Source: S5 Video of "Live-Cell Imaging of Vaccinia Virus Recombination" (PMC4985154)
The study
The authors use live confocal microscopy to follow vaccinia virus DNA and virus-encoded fluorescent proteins in infected cells, in order to time genetic recombination relative to other stages of infection. The virus replicates in cytoplasmic sites called factories.

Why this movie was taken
It is a timing reference, not a recombination test. BSC-40 cells (African green monkey kidney) stably expressing EGFP-cro, a DNA-binding fusion that labels cell nuclei and viral DNA in factories, were infected (MOI 5) with a vaccinia virus encoding the viral protein I1 fused to mCherry, under the native I1L promoter. Left panel: EGFP-cro (labelled GFPcro), inverted greyscale, dark = signal. Middle: mCherry, inverted greyscale. Right: merge, EGFP-cro green and I1-mCherry red. Spinning-disc confocal, 40x objective, one image every 5 min; the printed clock (h:min) runs from 1:10 to 10:00, apparently time after infection. Arrows added by the authors mark features of interest. No scale bar is visible in the frames supplied.

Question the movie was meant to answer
When and where do the EGFP-cro and I1-mCherry signals change during infection, and how do they relate in time and position?

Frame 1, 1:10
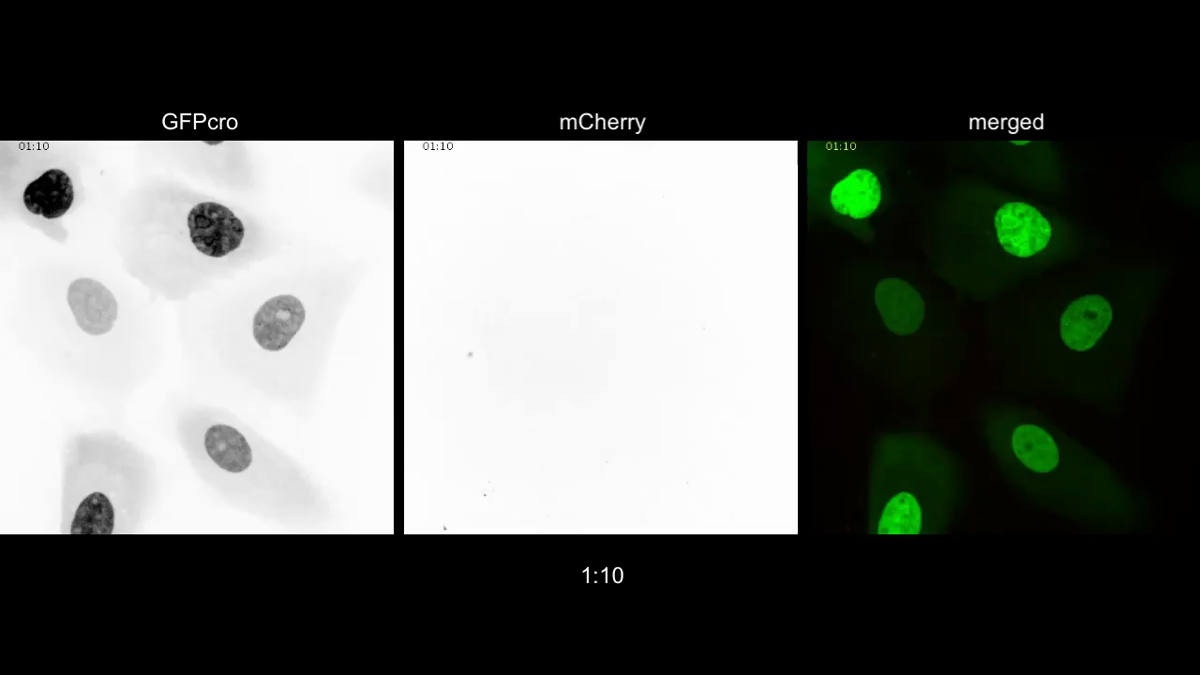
Vaccinia carries a DNA genome but never replicates it in the nucleus. Incoming cores transcribe early genes in the cytoplasm, then release genomes that are copied in factories by virus-encoded enzymes. From other work, replication permits intermediate and then late transcription, and I1 is a late, DNA-binding core protein needed to assemble mature virions. EGFP-cro binds DNA with little regard to its origin, so it should reveal a factory once enough viral DNA accumulates, while I1-mCherry from its native promoter should report the switch to post-replicative gene expression. The movie will give the interval between the two, and show whether I1 gathers on the viral DNA.

At 1:10 the cells show no sign of replication yet. EGFP-cro sits on host chromatin, filling each nucleus except for paler gaps that are probably nucleoli, and the cytoplasm holds only a faint, diffuse pool with no distinct factory. Nuclear brightness varies widely between neighbours, most likely from unequal reporter expression, so each cell is best compared with itself over time. I1-mCherry is absent apart from a few isolated specks; these could be input virions carrying packaged I1-mCherry, but debris would look the same. Infection itself is therefore not yet visible in any cell.

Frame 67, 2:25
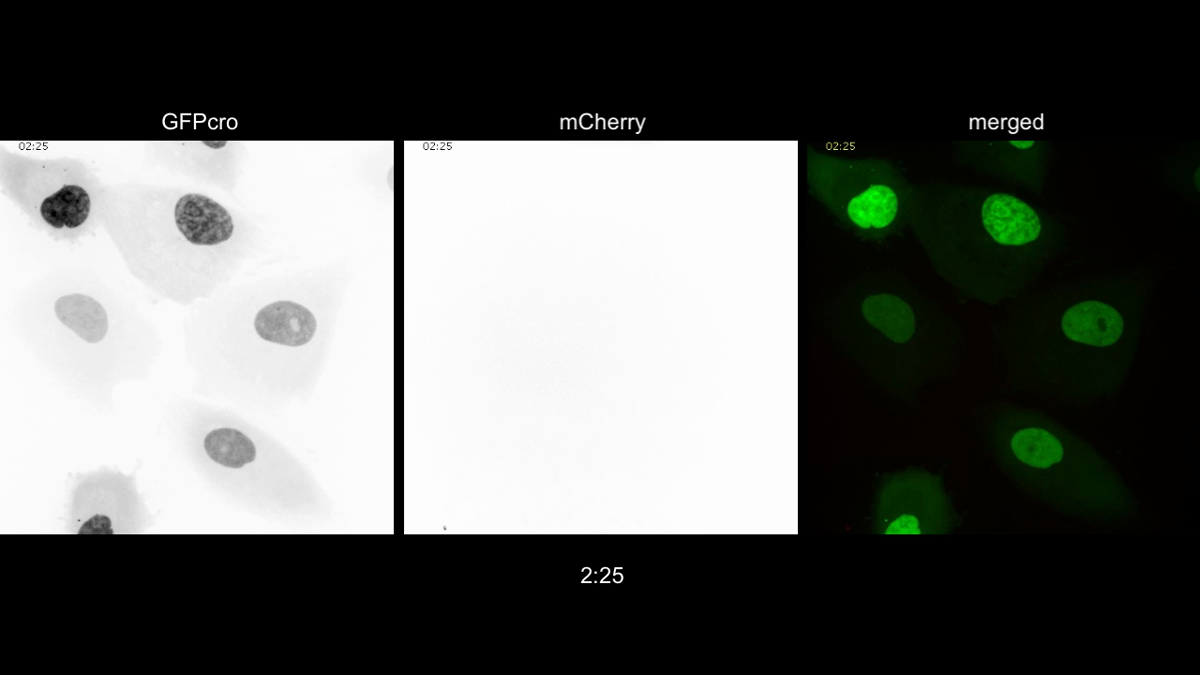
Infection is probably still in its early-gene phase, with the first candidate sites of viral DNA just appearing. Tiny EGFP-cro puncta emerge in the cytoplasm of a cell cut by the upper edge of the field at about 1:45, beside the upper-left nucleus from 1:55, and beside the bottom nucleus between 2:05 and 2:15. They could be nascent factories, where copied genomes now offer enough DNA to concentrate the probe, but reporter aggregates remain possible until they grow; the bottom cell already holds one faint, unchanging speck from about 1:25. The two fully visible nuclei involved express the reporter strongly, which may make small sites easier to detect there; the dimmer cells show none.

Several cells also remodel their edges. The bottom cell pulls inward and bristles with fine projections, probably retraction fibres. In other work, the vaccinia protein F11 drives cell contraction from about 2 h after infection, through RhoC and ROCK rather than RhoA (PMC5425256), although ordinary motility could contribute here.

I1-mCherry has not risen, so late expression is undetected. Most initial specks disappeared within half an hour, consistent with uncoating, bleaching or drift out of focus.

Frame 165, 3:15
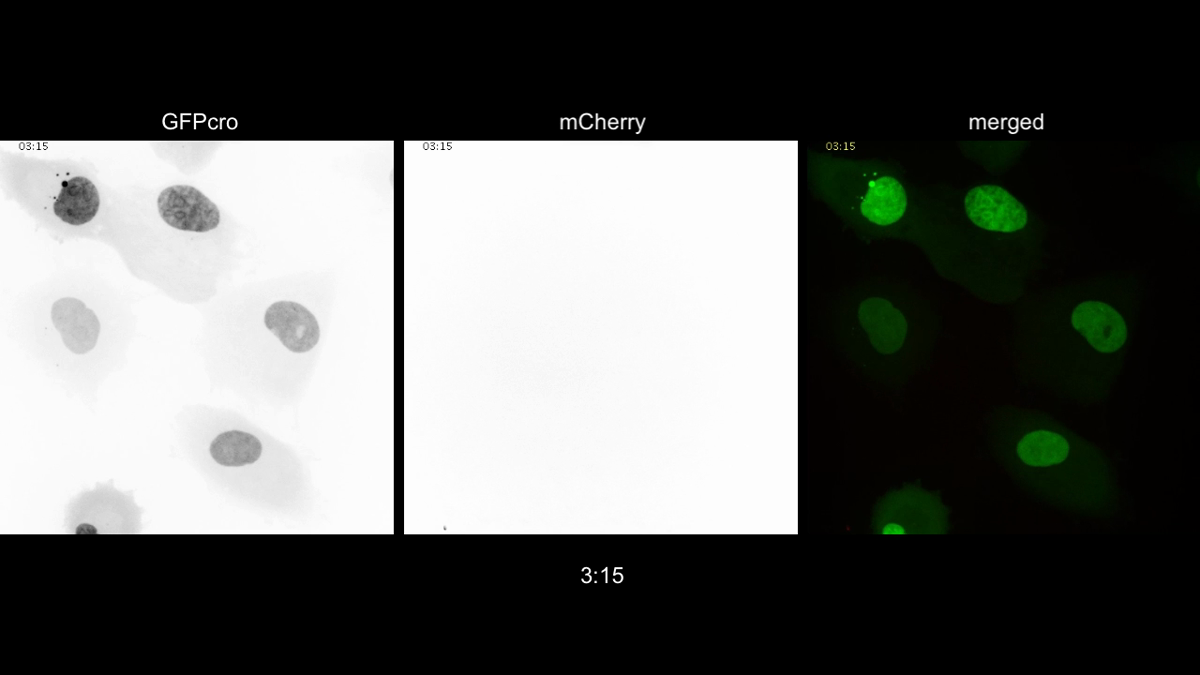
Viral DNA replication is now the best explanation for the cytoplasmic puncta, because they grow as young factories should. In the upper-left cell, the brightest punctum beside the nucleus enlarges modestly to 2:55, then becomes a compact round body by 3:15, with several smaller sites around it. Copying genomes in place would supply more DNA for EGFP-cro to bind, although fusion of small factories could add to the jump. The punctum in the cell at the upper edge, by contrast, stays the same small size, so not every spot need be a productive factory. Other work suggests each factory starts from a single infecting particle (PMC6964908), so several sites would fit an MOI of 5.

The dim cell below follows later: a barely visible punctum at the authors' arrow from 2:45, then four or five very faint ones by 3:00, of which the best two stand out by 3:15. Sites in such a weak expresser make reporter aggregation less likely. The lag may reflect later entry or uncoating, or poorer detection. The bottom cell shifts downward, and its early puncta leave the field by 3:00, so their fate is unknown.

The upper-left nucleus pales, perhaps as factories draw away probe, but the factory-free nuclei pale too, so bleaching could contribute. I1-mCherry has still not risen, so detectable viral DNA precedes detectable late expression.

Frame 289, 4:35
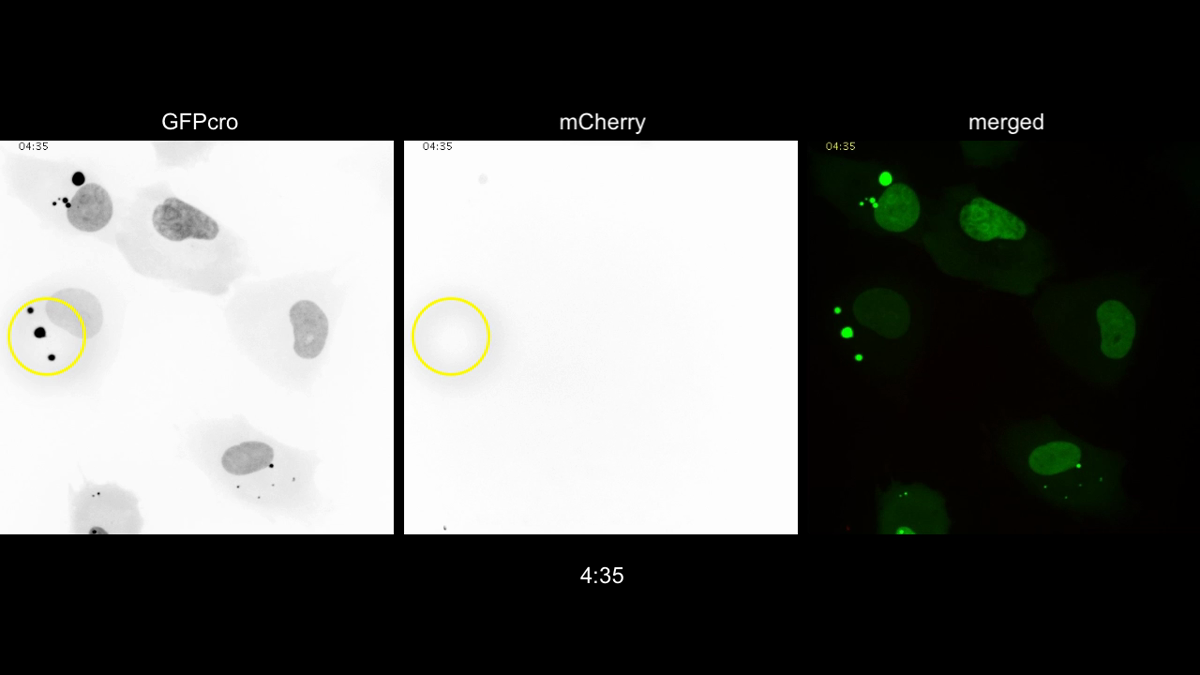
Late viral gene expression now probably becomes detectable, in a cell whose factories were among the first to form. Very faint I1-mCherry emerges at 4:25 and strengthens to 4:35, directly over the upper-left cell's largest factory, about 2.5 h after its first punctum. Its position fits I1 binding viral DNA, although probe bleed-through from so bright a factory is possible. The dim cell's circled factories, also intense, show no distinct I1 yet, which argues mildly against that.

Factories have meanwhile enlarged by fusion as well as replication. In the upper-left cell, two small sites approach the main factory and appear to join each other by 3:35, press against it as a two-lobed body at 3:45–3:50, and round up with it by 3:55. In the dim cell, the faint sites resolve to three by 3:35, swell sharply to 4:00, then grow more slowly. The lower-right cell begins later: three scattered puncta appear at 3:40 and another against its nucleus by 3:50, so infection is asynchronous even between neighbours. In the bottom cell, clear puncta emerge in view from about 4:25.

The upper-left nucleus loses nearly half its remaining EGFP-cro from 3:15, far more than the factory-free upper-middle one, supporting probe transfer to viral DNA. The factory-free right-hand nucleus also fades slightly, so bleaching or focus contributes.

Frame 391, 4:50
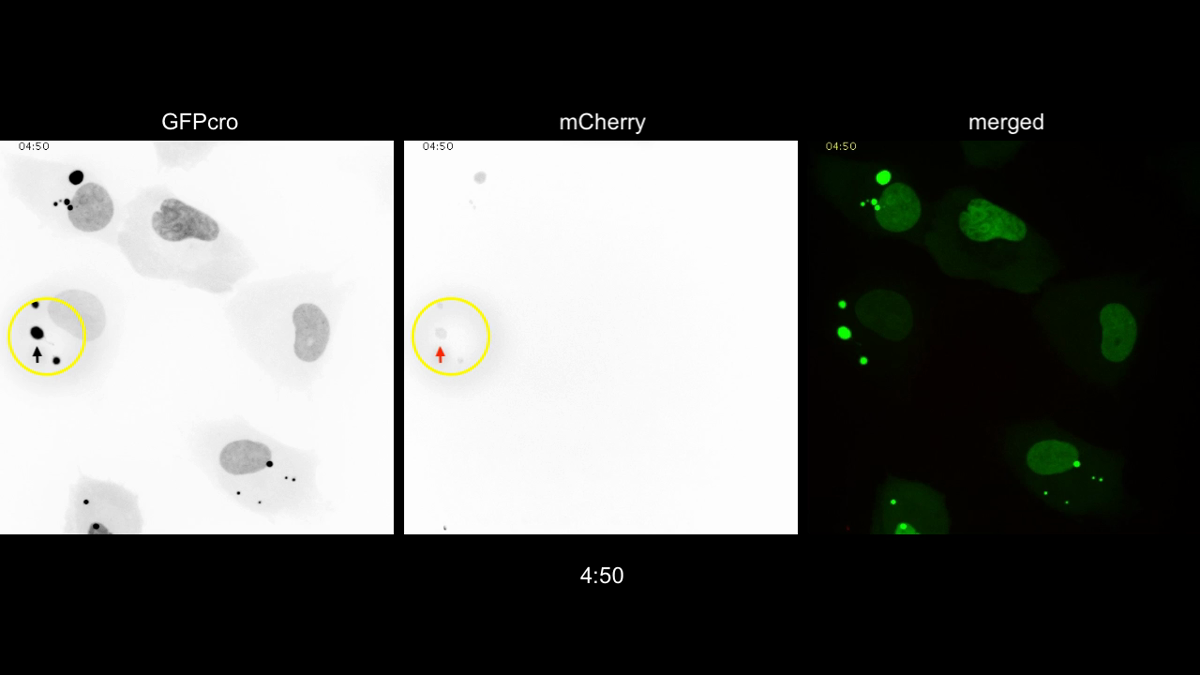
The dim cell now appears to switch on late viral genes. Faint I1-mCherry emerges at 4:45 over all three of its factories, the largest marked by the authors' arrow, and is clearer on each by 4:50, 2 h after its first EGFP-cro punctum (about 2.5 h in the upper-left cell). Simultaneous onset, within one 5-min frame, in three separated factories of different sizes suggests a cell-wide supply of I1 binding whatever viral DNA is available, although each factory could be making its own. The upper-left cell's I1 also strengthens on its main factory and shows on the smaller ones from 4:40.

Bleed-through is now less likely: the dim cell's factories were already intense at 4:40 without I1, though saturated display could hide further brightening. A fine EGFP-cro strand extends from the dim cell's largest factory toward the nucleus at 4:45, possibly viral DNA leaving the compact body.

Replication continues in the later cells, still without I1. The lower-right cell's perinuclear factory grows, and the bottom cell's two neighbouring puncta are replaced by one larger one by 4:40, probably by fusion.

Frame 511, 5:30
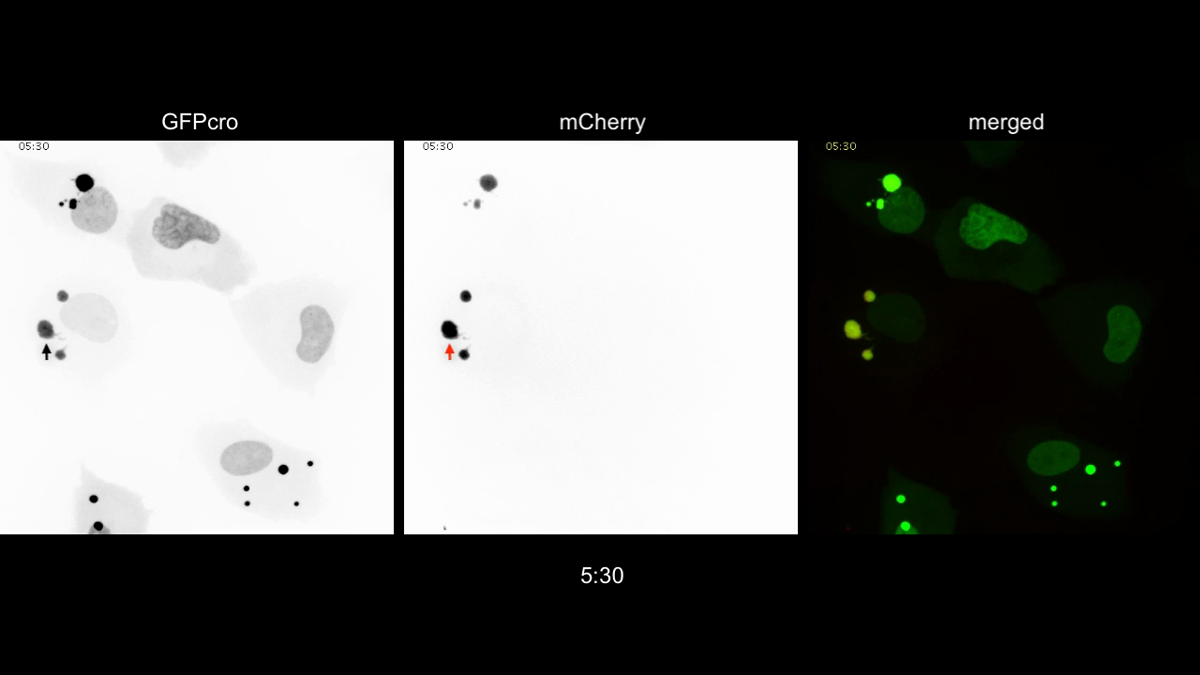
The dim cell now expresses late genes strongly: I1-mCherry rises slowly to about 5:00, then steeply, matching the upper-left cell by 5:10 and saturating the display over its largest factory by 5:30. The upper-left cell showed I1 first but climbs more gradually.

As I1 accumulates, the dim cell's factories lose EGFP-cro, already paler at 5:15 and clearly so by 5:30. These opposite trends rule out bleed-through as the source of this I1, and focus drift alone cannot explain the loss. I1 could displace EGFP-cro from viral DNA, or genomes entering immature virions could become less accessible. However, the dim nucleus also pales, so displaced probe is not visibly returning there, and falling reporter supply after viral host shutoff may contribute. The upper-left factories keep intense EGFP-cro, perhaps because probe is abundant and I1 lower.

Both leading cells also begin to lose their compact, round factories. In the dim cell, fine strands carrying EGFP-cro, and I1 from about 5:15, extend toward the nucleus. The upper-left cell's two nuclear-edge sites join by about 5:00; its main factory puts out one long strand at 5:15 and has an uneven outline by 5:30.

The lower-right cell's factories enlarge and move without I1, the largest leaving the nuclear edge. The bottom cell also lacks I1, but its factories can be followed only from about 4:25, so its delay cannot be timed from the early puncta that left the field.

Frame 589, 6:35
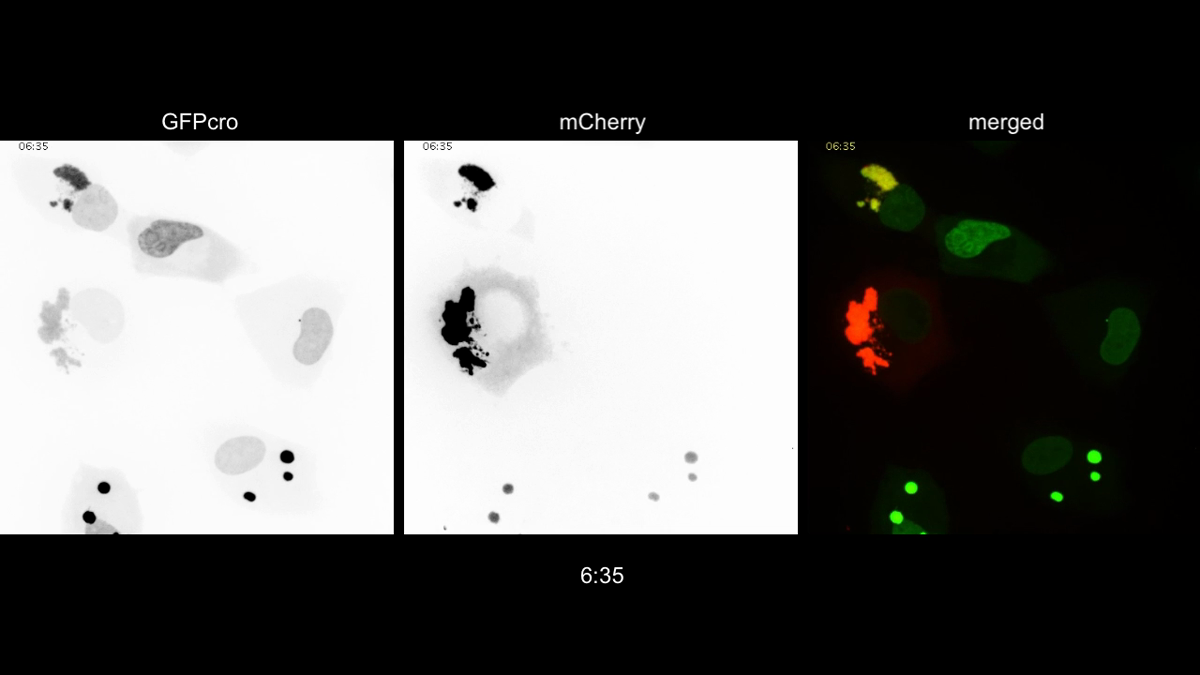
Late infection now reshapes the most advanced factories in both leading cells. The upper-left main factory, uneven since about 5:30, is clearly angular by 5:40 and elongates into a band beside the nucleus by 6:35. The dim cell's round factories turn irregular from about 5:45, their strands multiply, and they spread into a lobed mass by 6:35, with the upper and largest sites now joined. In other work, late viral proteins dismantle the factory's ER wrapping to build virion membranes (PMC6964908), so this is probably that transition; the small I1 puncta toward the nucleus could be virions or factory fragments. I1-mCherry also fills the dim cell's cytoplasm but not its nucleus, and does so faintly in the upper-left cell, suggesting synthesis outpaces binding to viral DNA.

The upper-left cell's I1 saturates the display by about 5:45. Its EGFP-cro pales from about 5:50 and has fallen by roughly 40% at 6:35, after the factory changed shape. This repeat strengthens the link between I1 accumulation and EGFP-cro loss, without showing displacement, and separates shape change from probe loss.

The lower-right cell's five sites become three by 5:55, with pairs drawing together first, supporting fusion. There and in the bottom cell, I1 emerges faintly at 5:55, about 2 h 15 min after the lower-right cell's first puncta. The right-hand cell shows a possible first factory beside its nucleus from 6:30.

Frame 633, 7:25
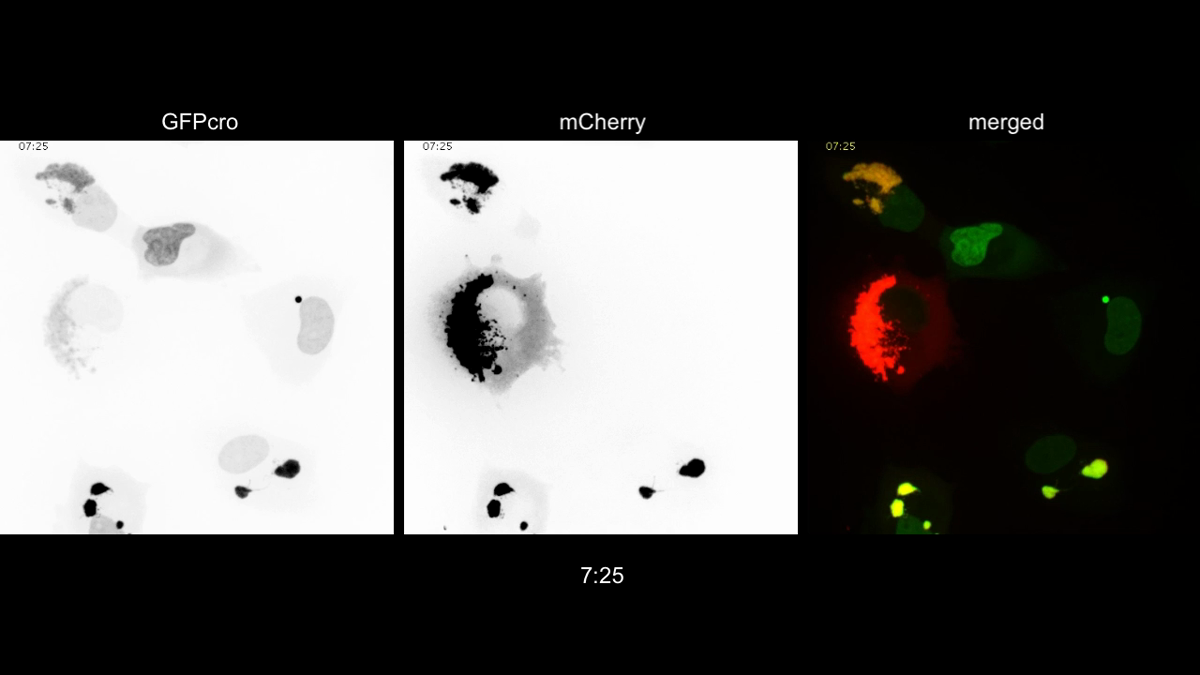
The two later cells now repeat the late programme. I1-mCherry climbs on every visible factory, saturating the display by about 6:50 in the bottom cell and 7:15 in the lower-right cell. The round factories then become angular and sprout fine strands, and the lower-right cell's EGFP-cro just begins to pale by 7:25. The same order in four cells makes I1 accumulation a consistent forerunner of factory remodelling, though not necessarily its cause.

The lower-right cell also shows fusion directly: two factories touch at 6:50 and join by 7:00. The joined body stays lobed for some 25 min, so merging is slow, and contact alone does not show that their DNA mixes.

In the dim cell, the I1 mass becomes a ragged crescent around the nucleus as EGFP-cro fades further. Small I1 puncta reach the far side of the nucleus by 7:25, probably virions, though fragments remain possible.

The right-hand cell's punctum grows clearly without I1, supporting a real, late-starting factory.

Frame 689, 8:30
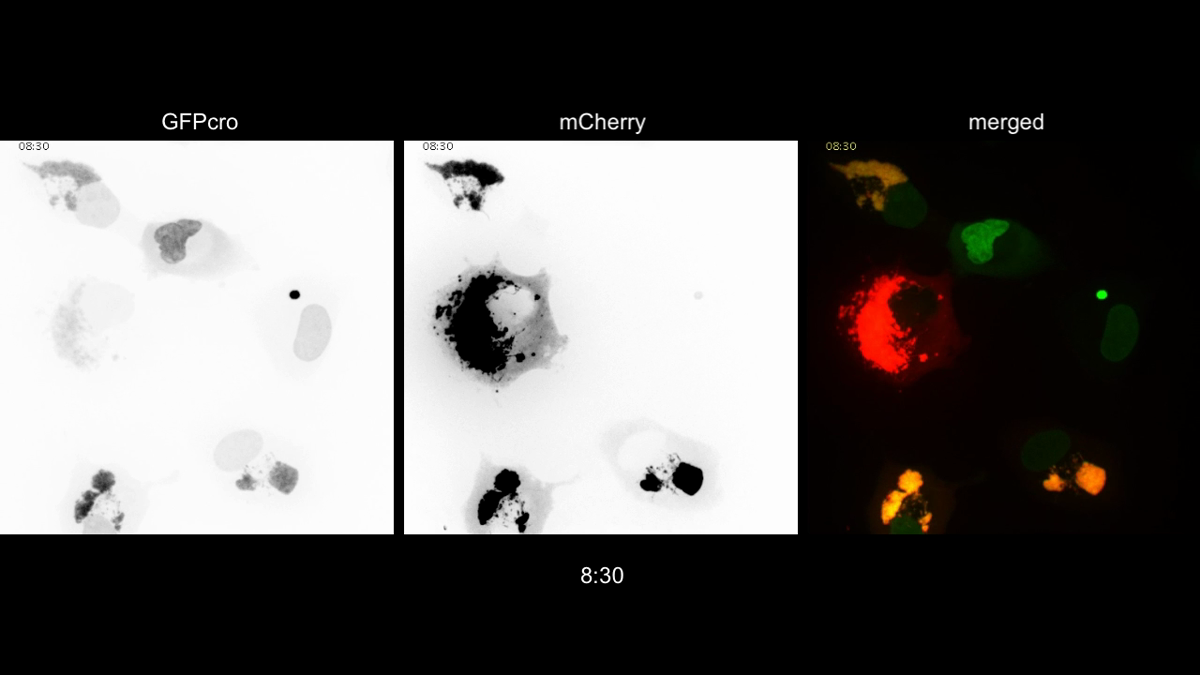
The right-hand cell begins late gene expression: faint I1-mCherry appears at 8:25 and is clearer at 8:30, exactly over its growing factory, about 2 h after that factory was first seen. The interval resembles those of the upper-left, dim and lower-right cells despite the much later start, so the late programme seems to run from each cell's own replication rather than from a shared infection time.

The two bottom cells move into the dispersal phase. In the bottom cell, two factories meet by 7:50 while puncta and strands spread between the sites. The lower-right cell's smaller factory extends long, straight I1 strands from 7:50 to 8:05, replaced by a cluster of puncta by 8:30. Their straightness suggests transport along microtubules, perhaps of virions or viral DNA. Soluble I1 builds up in the cytoplasm of both cells, outlining an I1-poor nucleus in the lower-right one, as in the dim cell. The upper-left cell, by contrast, passes its peak: the area of saturated I1 over its factories shrinks from about 8:00.

EGFP-cro pales in both bottom cells' factories as I1 stays saturated, while the right-hand factory, with barely any I1, stays intense. This argues against bleaching alone, although that factory is still growing and its saturated display could hide some loss.

